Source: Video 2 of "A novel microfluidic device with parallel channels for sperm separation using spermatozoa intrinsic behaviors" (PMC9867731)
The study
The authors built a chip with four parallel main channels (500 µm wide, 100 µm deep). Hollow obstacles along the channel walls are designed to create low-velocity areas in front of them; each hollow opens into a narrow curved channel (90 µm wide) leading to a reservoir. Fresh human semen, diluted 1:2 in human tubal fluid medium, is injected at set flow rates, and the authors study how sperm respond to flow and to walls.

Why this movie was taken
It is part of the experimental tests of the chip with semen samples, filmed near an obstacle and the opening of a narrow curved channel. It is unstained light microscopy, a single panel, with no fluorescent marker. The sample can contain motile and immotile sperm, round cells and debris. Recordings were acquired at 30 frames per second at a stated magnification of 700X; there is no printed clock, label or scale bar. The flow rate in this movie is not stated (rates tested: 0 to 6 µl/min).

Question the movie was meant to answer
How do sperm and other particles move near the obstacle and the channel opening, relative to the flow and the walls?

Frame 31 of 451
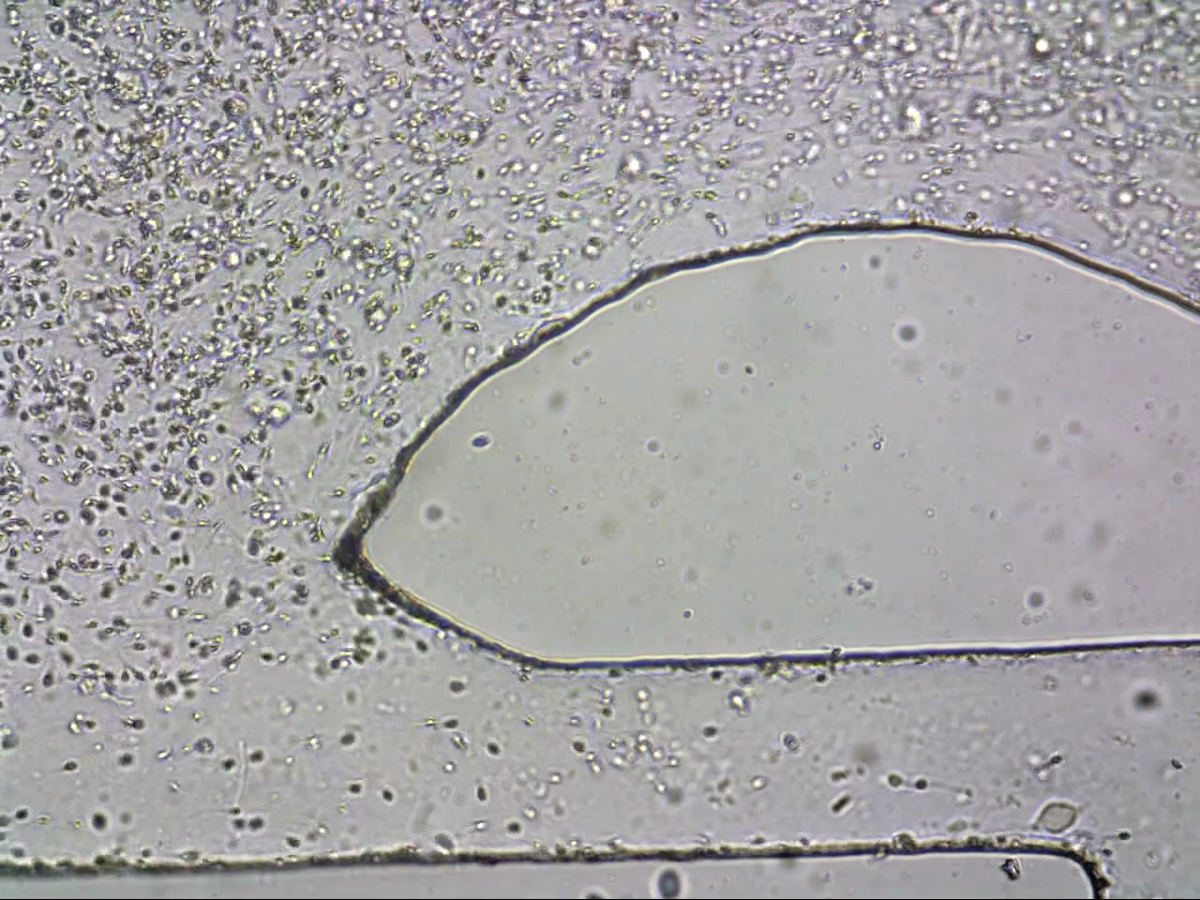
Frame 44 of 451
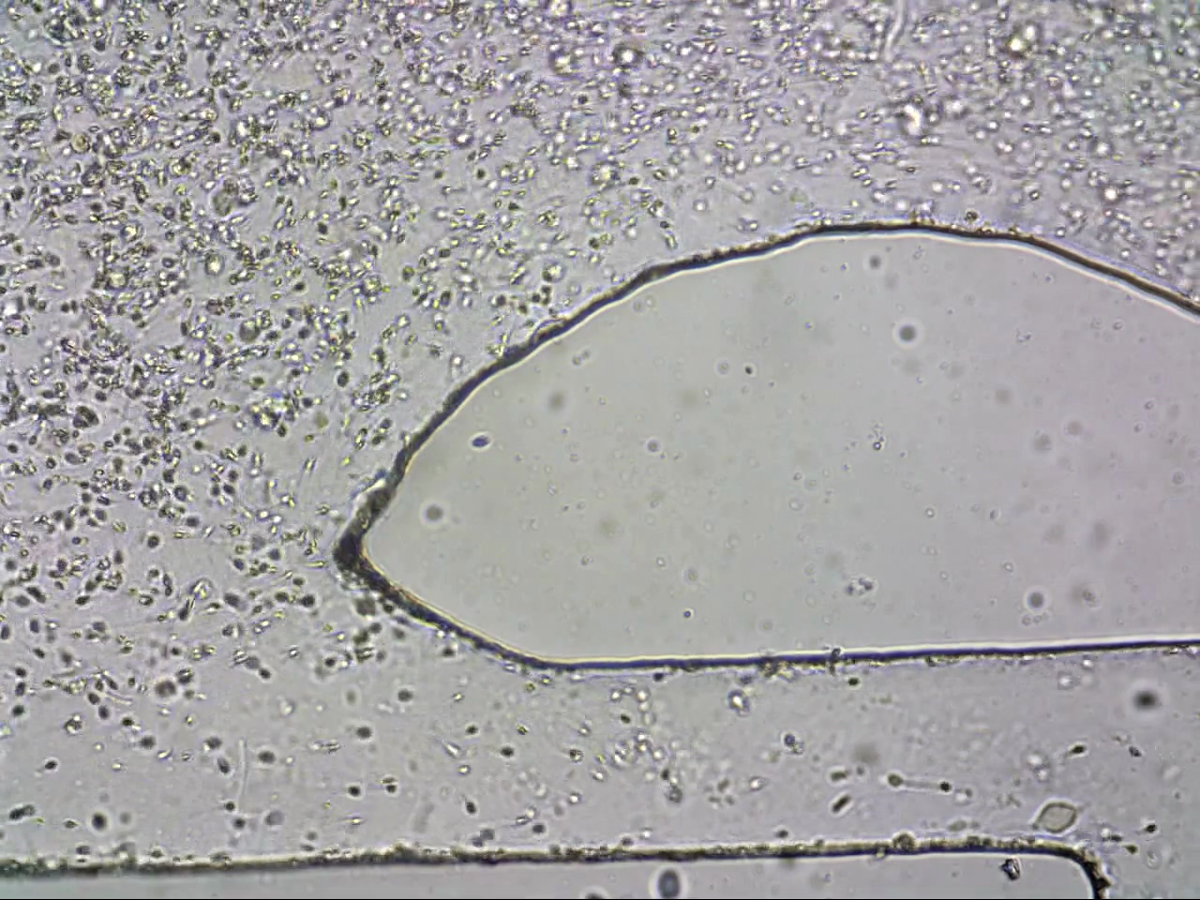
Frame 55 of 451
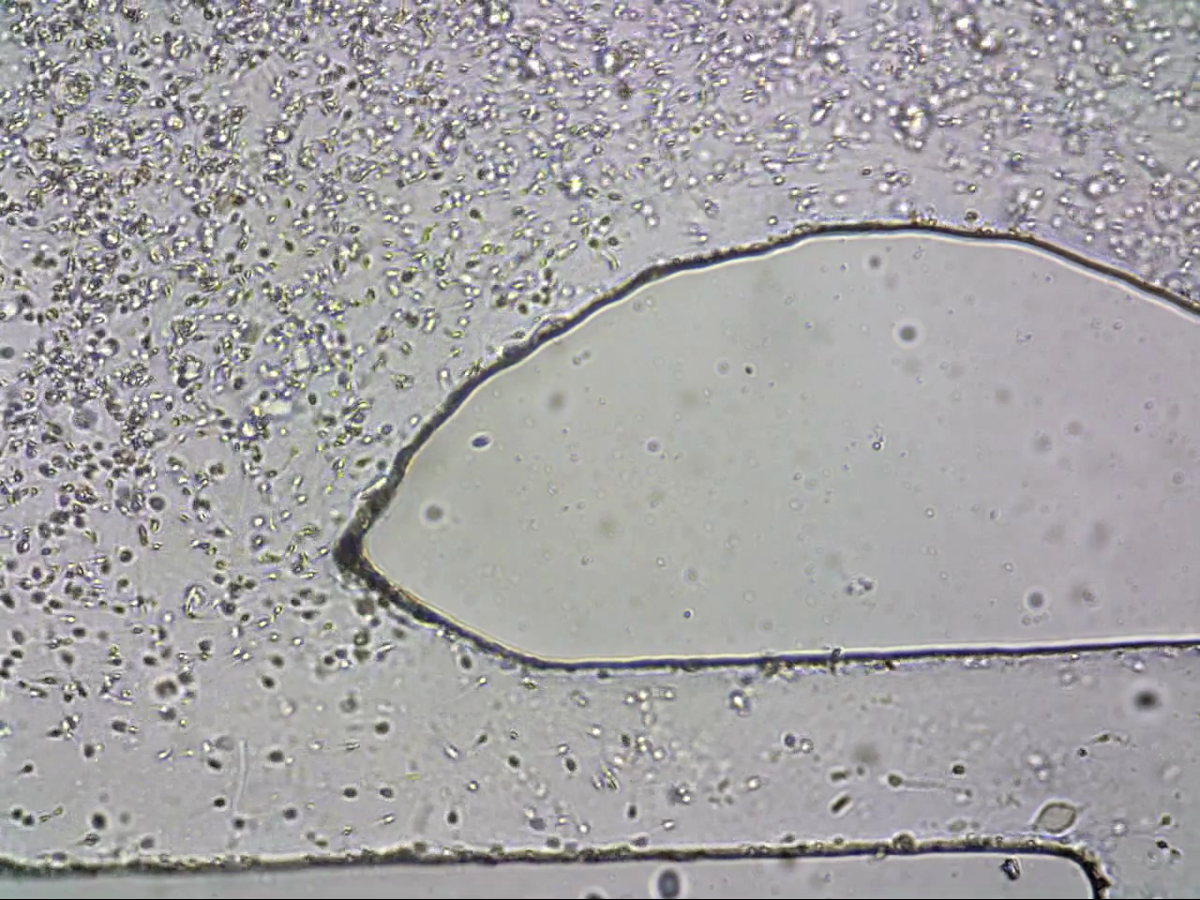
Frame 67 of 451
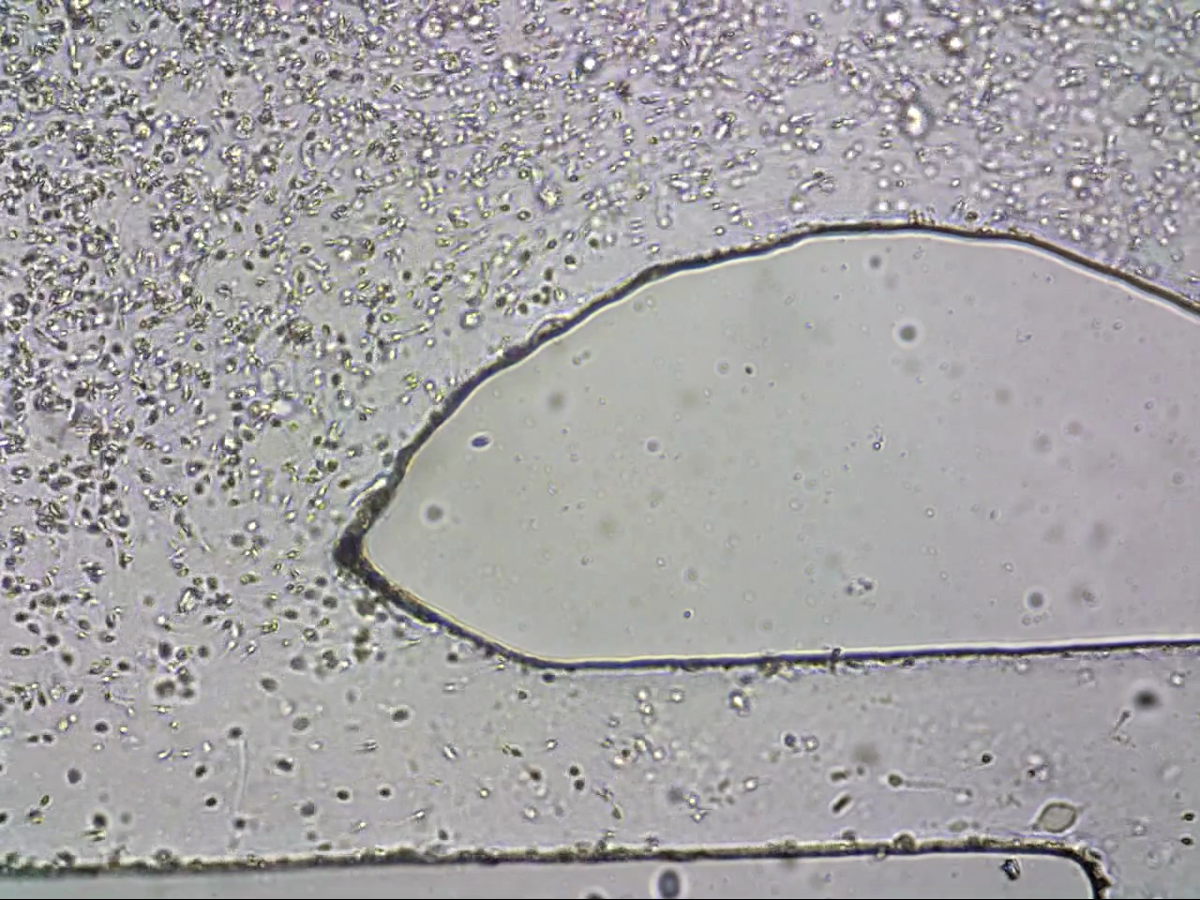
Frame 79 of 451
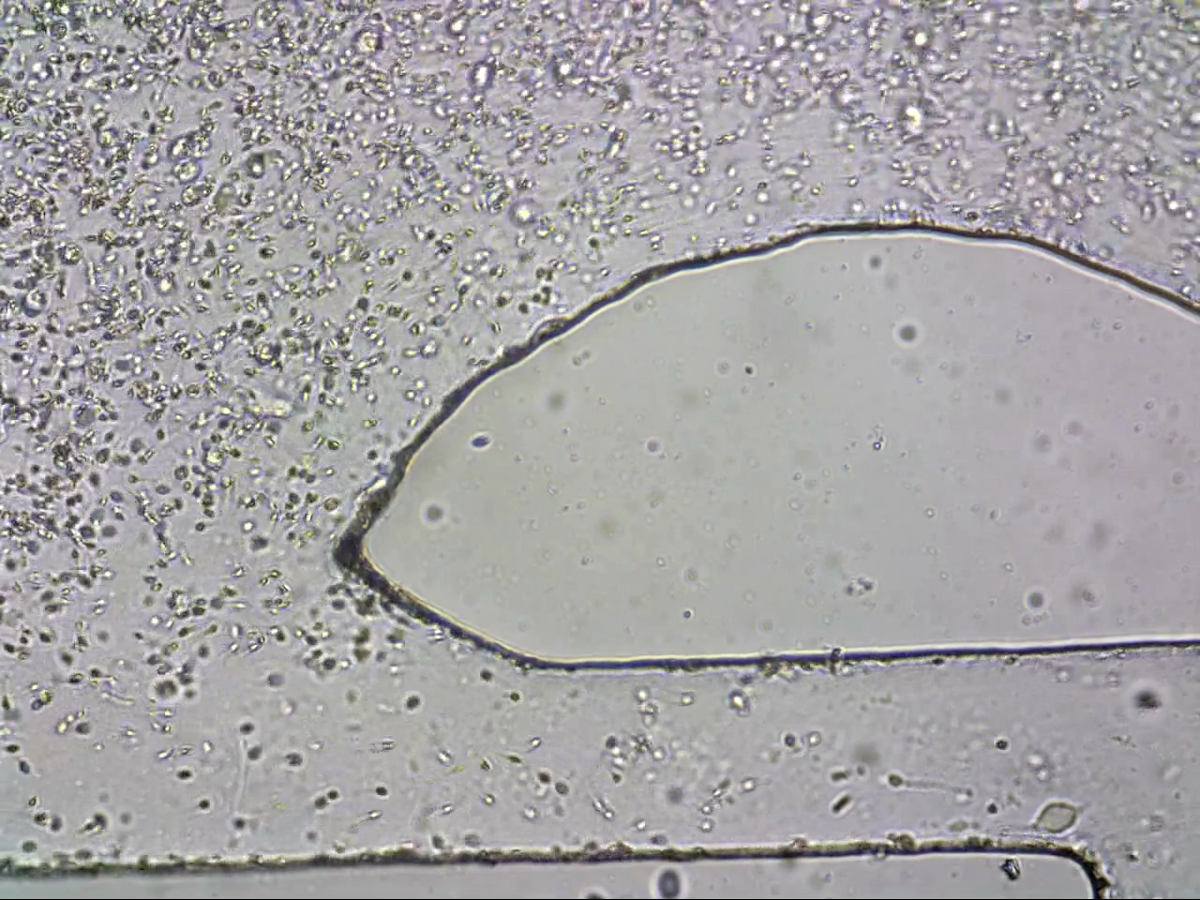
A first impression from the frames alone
The two walls of one passage carry different sperm traffic, nearly one-way on the far wall. Seen: tracks within about 5 µm of the far wall ran inward about 107 times and outward about 7, usually at about 20 µm/s. The flat face was mixed (about 15 inward, 17 outward), with faster outward sperm (median near 48 against 30 µm/s). Known: human sperm follow boundaries, but boundary-following alone predicts traffic both ways on both walls. Inference: the asymmetry could come from which wall sperm meet first, from fast cells circulating and returning by the other wall, or from a slow eddy driven across the mouth by the main stream, running in along the far wall and out along the flat face. The notes did not test the eddy directly. It is weakened because wall-lane speed stayed near 20-27 µm/s while the main stream rose from about 27 to 40-50.

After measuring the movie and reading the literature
Sperm enter and leave along different walls
In one 15-second movie of a narrow side passage of a sperm-sorting chip, 90 of 92 tracked paths along one wall ran inward, while sperm leaving through the middle of the passage mostly ran, faster, along the opposite wall; the cause is not tested.

What could not be tested comes first: there is no mirror-image passage, no zero-flow or killed-sperm control here, and only one sample movie with enough cells. The cause is therefore inferred.

The observation holds. After repeated frames were removed, 90 of 92 tracks along the far wall ran inward. The flat face had 29 inward and 27 outward, with exit faster, median 50 against 30 µm/s. One count per track sharpens this in mid-passage: at x=800 the far wall had 18 in and 0 out, the face 1 in and 11 out. The face is not an exit lane everywhere. At the mouth it was 5 in and 0 out, at x=1000 5 in and 7 out, and wider lanes are mixed. The far wall is steady in all thirds. S3 shows the same with about ten cells.

An eddy is unlikely but a weak flow is not excluded. Lane speed does not follow the stream, slow objects stay in the far lane while sperm pass, and the paper's simulation has no flow in the passage. Against this, one of two boxes in the passage gave 9 µm/s inward, perhaps swimmers.

I prefer an ordinary account, at about 50%: sperm follow walls, and each wall is fed from a different end. Upstream swimmers already hug the far wall in the main channel. At its convex inner corner, 8 tracks departed and none followed, but 18 were undecided. All 13 exit tracks at x=900 were on the face when first seen, 5 of them already beyond x=1080. How they got there is open: in S3 the exit cells near the bend are on the outer wall, yet beyond it the one clear exit cell was on the inner wall.

The rival, at about 35%, is in print. Human sperm keep to the right-hand corner and form opposed lanes at high density (PMC7299960). Both lanes fit and S2 is dense enough, but the published bias is far weaker and free cells here show no common turning.

All six figures were opened. The paper counts sperm entering and leaving, 490 and 100 per minute at 3 µl/min, and draws inward wall tracks, but never separates the walls. Its separated sperm swim at about the exit-lane speed. What remains new is modest: traffic split by wall, and a faster exit lane.

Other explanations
1. Keep-to-the-right lanes (about 35%, may act together with the best). For: human sperm in print prefer the corner on their right and form opposed lanes at high density; both lanes here have the wall on the swimmer's right in the image; S2 holds about 118 moving cells/mm, above the published 33/mm, though my count is not limited to one surface. Against: published asymmetry reaches 40%, here 90:2. Free S2 tracks show no common turning (x>560: 32 clockwise, 23 counter-clockwise; faster ones 10 and 14). S3 keeps the pattern at about 33/mm. The S3 outward cell on the inner wall has the wall on its left. Image mirroring unknown.

2. Eddy (about 4%). Its sense would fit. Against: seven slow objects stay in the far lane at -4 to +4 µm/s for 2-5 s while neighbours pass, though some may be stuck; lane speed does not follow the stream; the simulation has zero velocity in the passage and the bead does not go in. For, or unresolved: image correlation gave 9 µm/s inward in the upper-middle box and 0 in the lower one (stream control -33 to -122); few free slow objects, with median drifts -1 to +4 µm/s. S3 stream: two boxes 0-6 µm/s, a third implausible. Weak flow is not excluded.

3. Through-flow (about 2%): would push both walls alike.
4. Tracking artefact (<2%): kymographs agree.
5. Chance or one-sample effect otherwise (about 7%).

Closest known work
Nearest, PMC7299960 (opened): human sperm in straight channels without flow form opposed lanes preferring the right-hand corner, above a density threshold, asymmetry up to 40%. Same: opposed lanes, wall on the right. Left as new: a bent side passage beside a flowing channel, a much stronger bias on one wall, a faster exit lane.

PMC9867731 (source, opened): counts in and out; not by wall.

PMC8443654 (opened, passages): pocket device; sperm leave the wall at a sharp turn without flow; about 50% of trapped sperm follow the boundary back out. Same: wall-following in and out. Differs: no per-wall directions in the passages read.

PMC4448824 (opened, passages): model of sperm scattering, citing Denissenko 2012 for departure at corners. Same: departure at a convex corner; differs: no traffic.

PMC4876399 and PMC4031982 (not opened; abstracts): corner swimming in bull sperm; upstream swimming.

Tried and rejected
Repeated frames as a source of false speeds: removed. Common turning sense of free cells: not found. Corner fate: 8 depart, 0 follow, 18 undecided, so not decisive. Return route beyond the bend in S3: one outward cell on the inner wall, no clear outer stream, so the outer-wall route is not supported there. Eddy tests: few passive objects and one box with 9 µm/s. Fixed-texture drift 0.1-0.45 px, negligible. Late S3 and S4: camera motion. Further searches found nothing closer.

